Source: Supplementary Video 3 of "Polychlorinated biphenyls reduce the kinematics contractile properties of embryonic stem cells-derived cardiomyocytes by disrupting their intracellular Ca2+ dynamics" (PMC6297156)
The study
The authors differentiate mouse embryonic stem cells (R1 line) through embryoid bodies into perinatal-like cardiomyocytes, which form compact, spontaneously beating syncytia. They expose them for 24 h to Aroclor 1254, a commercial mixture of polychlorinated biphenyls (PCBs), and study contraction and intracellular calcium handling.

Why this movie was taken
It is one of three example recordings for the contraction assay: control (0.01% DMSO), 1 µg/ml and 2 µg/ml Aroclor. This one is the 2 µg/ml sample. Embryoid bodies were plated on gelatin-coated glass-bottom dishes on day 5, exposed on day 15 and filmed in a Nikon BioStation IM at 37 °C and 5% CO2. Single greyscale panel of unlabelled cells (the look suggests phase contrast, but the paper does not say); no fluorescent marker. Videos were captured with Snagit software; many consecutive frames in the file are repeats. No clock or scale bar is visible in the first and last frames, and frame interval and pixel size are not given.

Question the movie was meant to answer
How does the syncytium move after 24 h in 2 µg/ml Aroclor, in rate, speed, force and extent of beating?

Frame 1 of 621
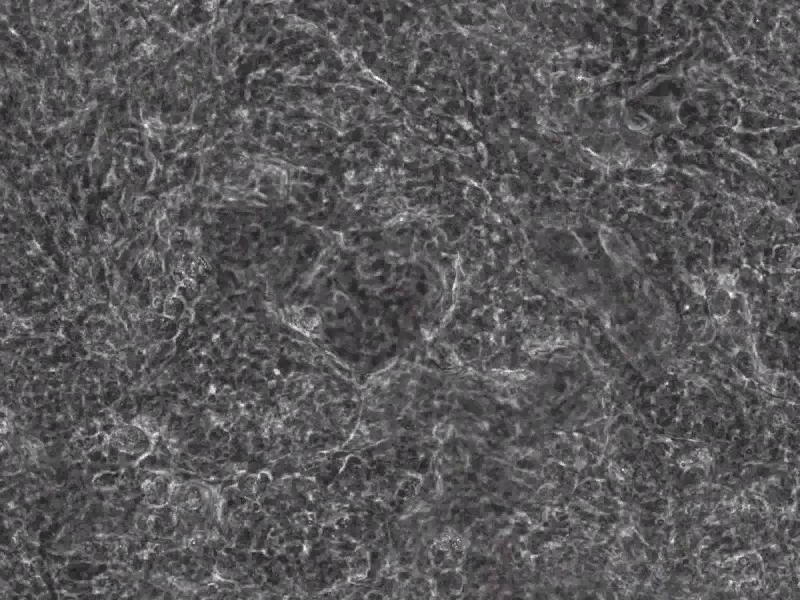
Cardiomyocytes derived from mouse stem cells are packed here into a dense outgrowth of a plated embryoid body, probably alongside non-muscle cells that cannot be told apart without a marker. In such syncytia, pacemaker-like cells depolarise spontaneously and gap junctions pass the action potential from cell to cell. In each myocyte, calcium enters through L-type channels and triggers further release through ryanodine receptors; the sarcomeres shorten, then relax as SERCA and the sodium-calcium exchanger clear the calcium. Beat rate therefore reflects mainly the pacemaker, speed and force the calcium transient and myofilaments, and extent how far excitation spreads among contractile cells. Aroclor could disturb any of these steps; in other preparations, some PCB congeners sensitise ryanodine receptors and others activate the aryl hydrocarbon receptor.

After 24 h at 2 µg/ml, the tissue remains a continuous, attached sheet, with no open gaps and no widespread rounding or blebbing, so gross cell loss is not evident. Its architecture is uneven: elongated, refractile cell borders or fibres curve around smoother patches near the centre, while scattered rounded cells lie among them. Sarcomeres are not resolved, and one still frame cannot show whether the syncytium is relaxed, contracting or silent; displacement of these borders will reveal that.

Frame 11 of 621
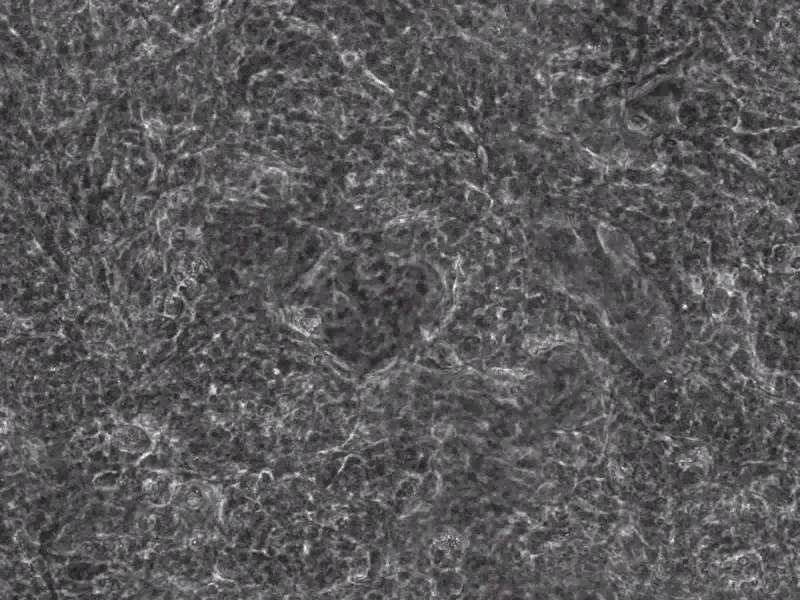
The syncytium rests for most of this interval and then makes one abrupt movement that looks like a contraction. Every border holds its position until the last sampled moment, when the short refractile border above the smooth central patch and the oval cell beside it are pulled toward the patch, the oval cell by about a fifth of its own length. Strands farther out move the same way, while the elongated patch on the other side shifts a smaller distance toward the central one. Tissue drawn inward from opposite sides cannot be drift of the dish; myocytes between the two patches are probably shortening and pulling their neighbours. Excitation reaching them through gap junctions, followed by calcium release, would produce such a sudden, convergent pull.

The movement is broad rather than confined to one border: about two-fifths of the field is measurably displaced, although the smooth central patch and the far margins stay nearly still. Those quiet areas could be non-muscle, unexcited or held taut. Recurrence would be needed to call this beating, and one movement gives no rate.

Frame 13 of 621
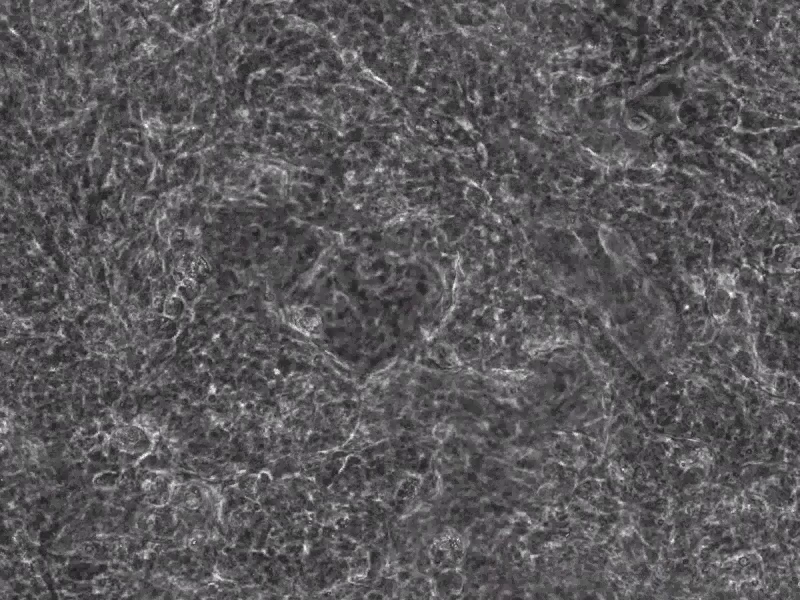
The syncytium is relaxing: the structures pulled inward a moment ago have sprung back. The short border and oval cell above the central patch move away from it by almost exactly the distance they had been drawn toward it, and the elongated patch returns outward, so all sit close to where they rested before the movement. Myocytes would release in this way as SERCA and the sodium-calcium exchanger lower calcium and crossbridges detach; the stretched neighbours and the substrate then return stored elastic energy. Cells that never shortened would recoil too, so the region that moves need not match the region that was excited.

The return within one sampled step points to a brief twitch with no sustained contracture. The graded recoil, largest above the central patch and fading toward the margins, supports mechanical coupling through the sheet. Its true speed is unknown, because the file repeats frames and gives no time scale, so neither slowed nor normal relaxation under Aroclor can be read from it.

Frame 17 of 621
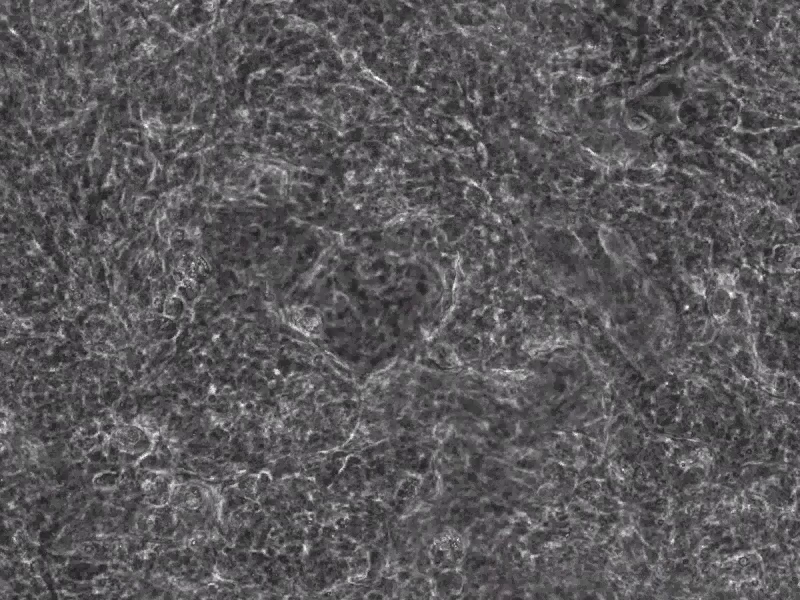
The syncytium is at rest. The short border and oval cell above the central patch, the strand farther out and the elongated patch all hold the positions they occupied before the contraction, apart from a trace of settling too small to separate from the encoding. The elongated patch regains fine texture without its edges moving, which is recovery from compression blur.

This stillness fits diastole: calcium has probably fallen far enough for crossbridges to detach, while pacemaker-like cells depolarise toward the next action potential. A contraction plateau is ruled out, because the tissue is at its resting length rather than held inward. The length of the pause cannot be read as a slow rate under Aroclor, since the file contains repeated frames, and a single twitch does not yet show whether the tissue beats rhythmically.

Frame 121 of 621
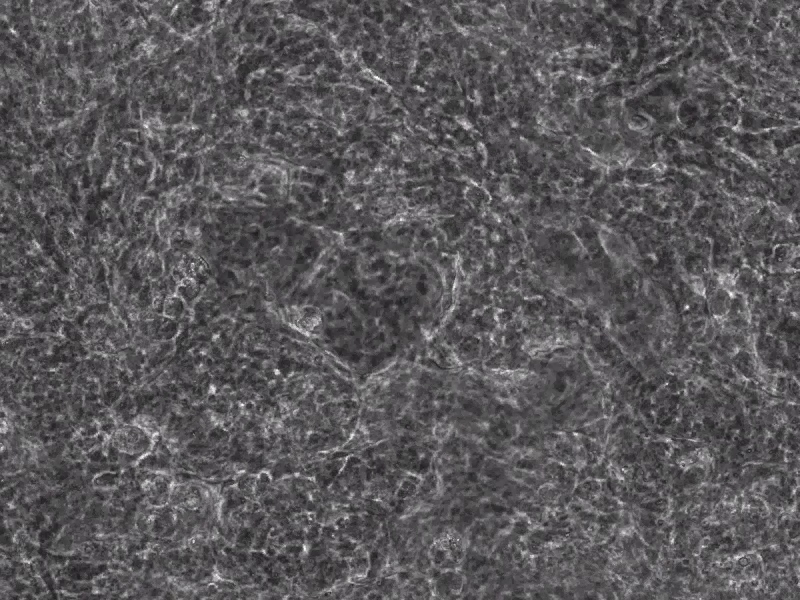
The syncytium is beating. Six more contractions follow the first at intervals of about 16-18 frames, each followed by return to rest within a few frames, as expected if a pacemaker repeatedly excites myocytes that shorten and then relax. In the strongest ones the oval cell and short border above the central patch are pulled toward it by about a fifth of the oval cell's length. The elongated patch moves roughly two-thirds as far, toward the central one, as its outer border sharpens. Below the central patch, two flanks of tissue are also drawn toward each other, marking a second contractile zone.

The zones do not contract together. In two of these beats the tissue below the central patch is already drawn in while that above is almost still, and a moment later the lower tissue has relaxed or is relaxing as the upper tissue moves. That order fits excitation spreading upward through gap junctions, but mechanical order need not follow electrical order (PMC7511828), so delayed calcium release or a slack tissue link could contribute.

The strongest beats displace about 70% of the field measurably; the central patch and far margins move least. There is no lasting shortening, gap or rounding, so the myocytes still relax between beats after 24 h of Aroclor. Without true timing or the control, altered rate, speed or force cannot be judged.

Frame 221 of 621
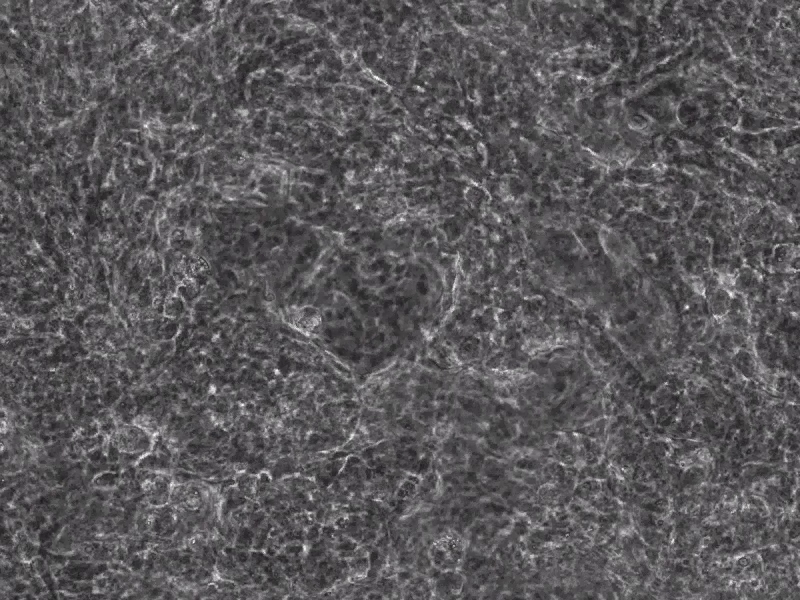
The syncytium keeps its rhythm, with six more contractions at intervals of about 16-18 frames, and its resting state has not changed. The short border and oval cell above the central patch, its flanking fibre and the elongated patch return to much the same places, with no new gaps or rounding. Calcium removal and crossbridge release therefore still suffice for relaxation, with no build-up of contracture.

The latest beat shows the order of contraction clearly. Tissue below the central patch draws in first while that above is nearly still; by the next sampled moment the oval cell and short border above have been pulled strongly toward the patch, and the elongated patch has joined. In an earlier beat here the lower zone also relaxed first, while the upper tissue was still displaced. The same sequence suggests that a stable pacemaker and conduction route engage the lower zone before the upper one, though regional differences in excitation-contraction delay could mimic it.

Movement is largest above the central patch, smaller around the elongated patch and below, and weakest in the central patch and at the far margins. The intervals are even within the precision of the sampling, but whether Aroclor altered rate, speed or force cannot be judged without true timing and a control.

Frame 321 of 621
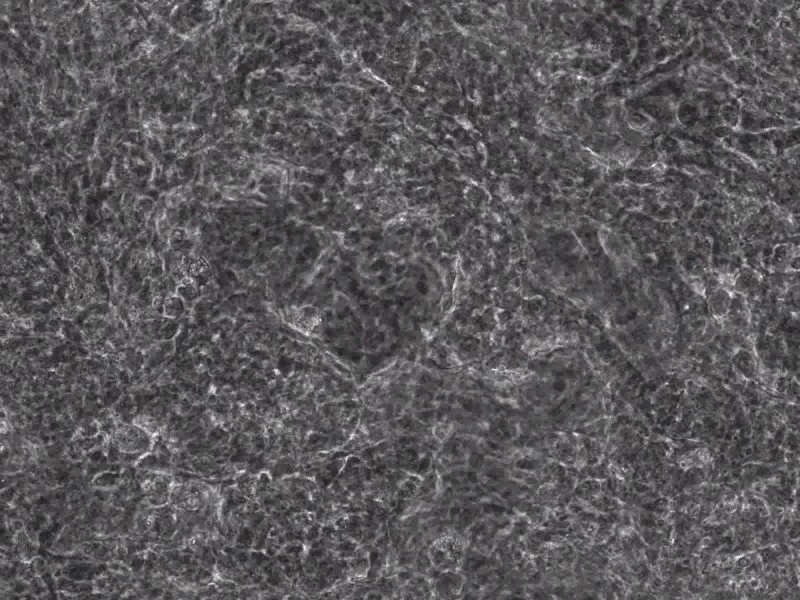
The syncytium beats throughout this interval, with six contractions at intervals of about 16-17 frames. Most draw the tissue above the central patch strongly toward it and bring in the elongated patch, as before. The pacemaker therefore keeps firing and the same contractile zones keep responding.

The last contraction shows only its edges. The two flanks below the central patch are drawn slightly together while the oval cell and short border above remain still; by the next sampled moment the lower tissue has relaxed and the upper tissue is only slightly displaced. That order matches the start and tail of the earlier beats, so the main pull probably fell between the sampled images, although a truly weak beat cannot be excluded. Nothing here shows that pacemaking stopped or slowed.

The resting sheet is unchanged: the short border, oval cell, flanking fibres and elongated patch sit close to where they were at frame 221, with no gaps or spreading rounding. Calcium removal and crossbridge release still keep pace with the beat.

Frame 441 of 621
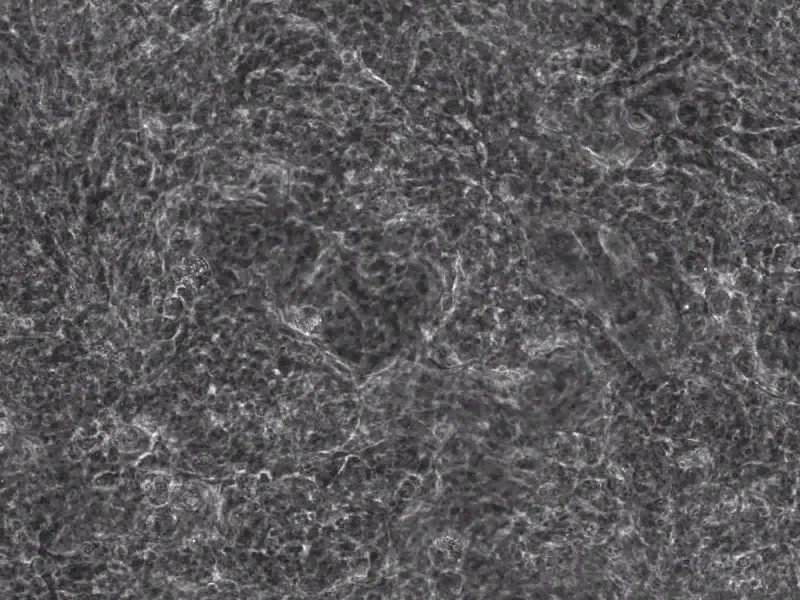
The syncytium is still beating, with seven contractions at intervals of about 16-18 frames, so the rhythm is unbroken. In the latest one the oval cell and short border above the central patch are pulled toward it by about a fifth of the oval cell's length, while the elongated patch moves about half as far toward the central one and its outer border sharpens. Nearly all of this reverses by the next sampled moment, and the cells then hold still. The brief twitch and longer rest fit a calcium transient that is cleared well before the next beat, but repeated frames prevent any measure of speed.

Two of these beats again show tissue below the central patch drawn in before the tissue above has moved appreciably. The persistence of that order supports a fixed route of activation or a fixed regional delay, rather than a pacemaker site that wanders from beat to beat. More than half of the field is displaced in the latest beat, with the central patch and far margins nearly still.

Resting positions match frame 321, with no new gaps or contracture. Without the control, an Aroclor effect on rate, force or extent cannot be assigned.

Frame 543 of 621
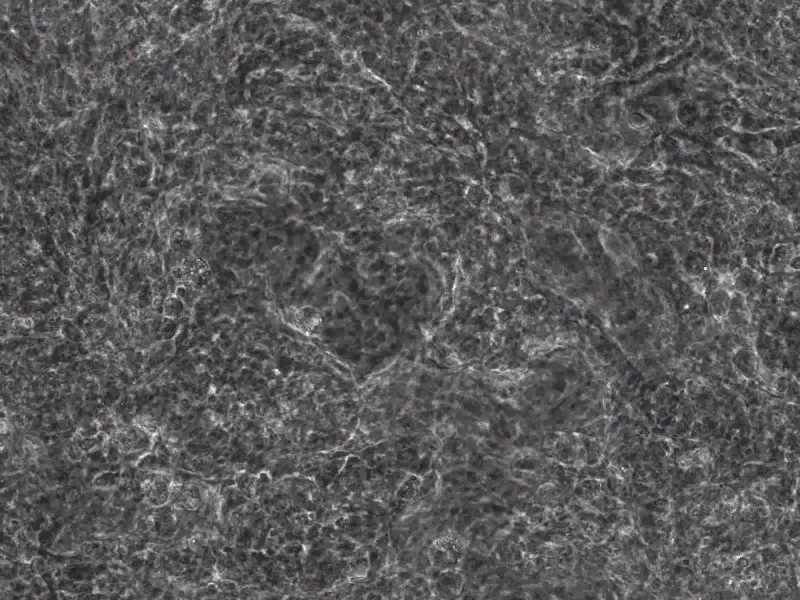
The syncytium has gone on contracting, with six beats at intervals of about 16-17 frames, and relaxes fully enough between them to avoid contracture. The short border and oval cell above the central patch, the fibre and granular cell on its flank, and the elongated patch all lie close to their earlier resting positions, with no new gaps or spreading rounding.

The latest beat was caught only at its beginning and end. Cells on either side of the branching borders below the central patch are drawn toward each other while the oval cell and short border above hold still; by the next distinct image the lower tissue has relaxed and the upper tissue is only slightly displaced. In an earlier beat of this interval the same early pull below was followed by a clear pull above. The upper zone therefore probably contracted between images here too, though failed spread to it on this one beat cannot be excluded.

The sheet is now quiet, probably in diastole. The central patch itself barely moves in any beat, but whether its cells are unexcited, non-muscle or held taut by opposing pulls is unknown, and none of this can yet be tied to Aroclor.

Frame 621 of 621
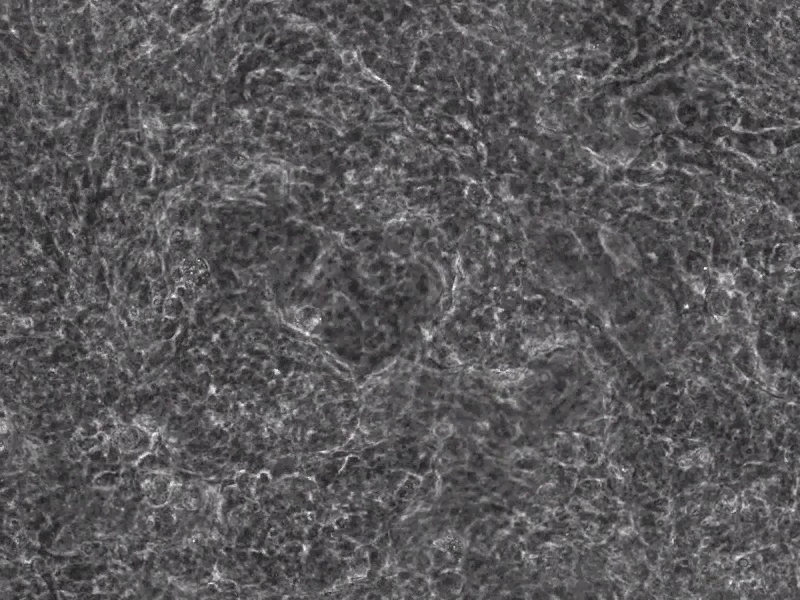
The syncytium is still beating as the recording ends, with five more contractions at intervals of about 16-18 frames. In the last one the oval cell and short border above the central patch are pulled strongly toward it, the elongated patch shifts toward the central one with its outer border sharpened, and the flanks below draw together. At the next sampled moment the lower zone has largely relaxed while the upper tissue is still partly displaced; soon afterward all rest, probably in diastole with calcium low. The lower zone thus leads in relaxation as it does in contraction.

Resting positions again match frame 543, with no contracture or new gaps. After 24 h in 2 µg/ml Aroclor, this sheet retains spontaneous excitation, working crossbridges and enough calcium removal to relax between beats. The last beat displaces roughly 70% of the field, in zones that shorten in sequence, so excitation or tension reaches most of the sheet. The nearly still central patch and far margins could be non-muscle, poorly coupled or stiff, and could predate exposure. Changes in rate, speed, force or extent need the control and true timing, and a calcium defect needs a calcium signal.

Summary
This cardiomyocyte syncytium beats spontaneously and regularly. Pacemaker-like cells are known to depolarise and excite neighbours through gap junctions; each calcium transient drives sarcomere shortening, and its removal permits relaxation. Here only tissue movement is visible.

From frame 11 to about frame 611 the sheet contracts 37 times, about every 16.7 frames (intervals 15-18, within sampling precision). In each well-sampled beat, tissue above the smooth central patch is pulled toward it and the elongated patch moves inward from the other side, while two flanks below the central patch draw together. The frame 11 movement was a contraction, frame 13 its completed recoil and frame 17 diastole. The quiet moments at frames 321 and 543 are pauses in an unbroken rhythm.

The zones act in sequence: the tissue below the central patch contracts and relaxes before the tissue above it. Resting positions stay close throughout, with no contracture, widespread rounding or tissue loss. After 24 h of Aroclor, excitation, contraction and relaxation therefore all persist.

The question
The movie answers partly. Rate is regular, and each twitch occupies only a few of about 17 frames, but unknown timing prevents conversion to beats per minute or shortening speed. Extent is broad but uneven: strong beats displace about 70% of the field, most above the central patch and least in that patch and at the far margins. Force was not measured, because displacement also depends on tissue stiffness.

The paper's other two clips give a rough comparison. The control beats about every 7-8 frames, moves measurably across essentially its whole field, and its largest displacement is about 1.9% of field width, against 0.8% here. The 1 µg/ml sample beats about every 16-20 frames, over an area similar to this one, with a largest displacement of about 1.4%. If the clips share frame rate and magnification, both exposed samples beat at less than half the control rate and over less of the field, and this sample also has the smallest peak movement. One dish each cannot separate Aroclor from variation among embryoid bodies, and none shows calcium handling.

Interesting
1. Beat size appears to vary, but sampling probably explains most of it. When movement below the central patch is plotted against movement above it, strong and weak beats fall on one shared loop, in both halves of the movie; apparent weak beats (near frames 79, 149, 314, 529 and 562) lie on its start or tail. This fits a stereotyped twitch, without needing variable calcium release. Confidence is moderate; original high-speed video would test it.

2. The lower zone leads consistently. Near frames 27, 95, 197, 213, 363, 395 and 495 it is well drawn in before the upper zone moves appreciably, and near 183 and 613 it relaxes first. Sequential excitation is likely, but contraction order can differ from electrical order (PMC7511828). The control also moves in sequence, so sequence alone is not a sign of Aroclor. The order is fairly certain, its cause is not; voltage imaging with connexin 43 staining would separate slow conduction from regional mechanical delay.

3. The apparent slow creep after some beats is not good evidence of slow calcium removal. All regions show a small slow drift that resets together at a video refresh every 20 frames, whatever the phase of the beat. A true slow relaxation phase is known in human iPSC-derived sheets (PMC7511828), but finding one here would need uncompressed video with calcium imaging, beside controls.

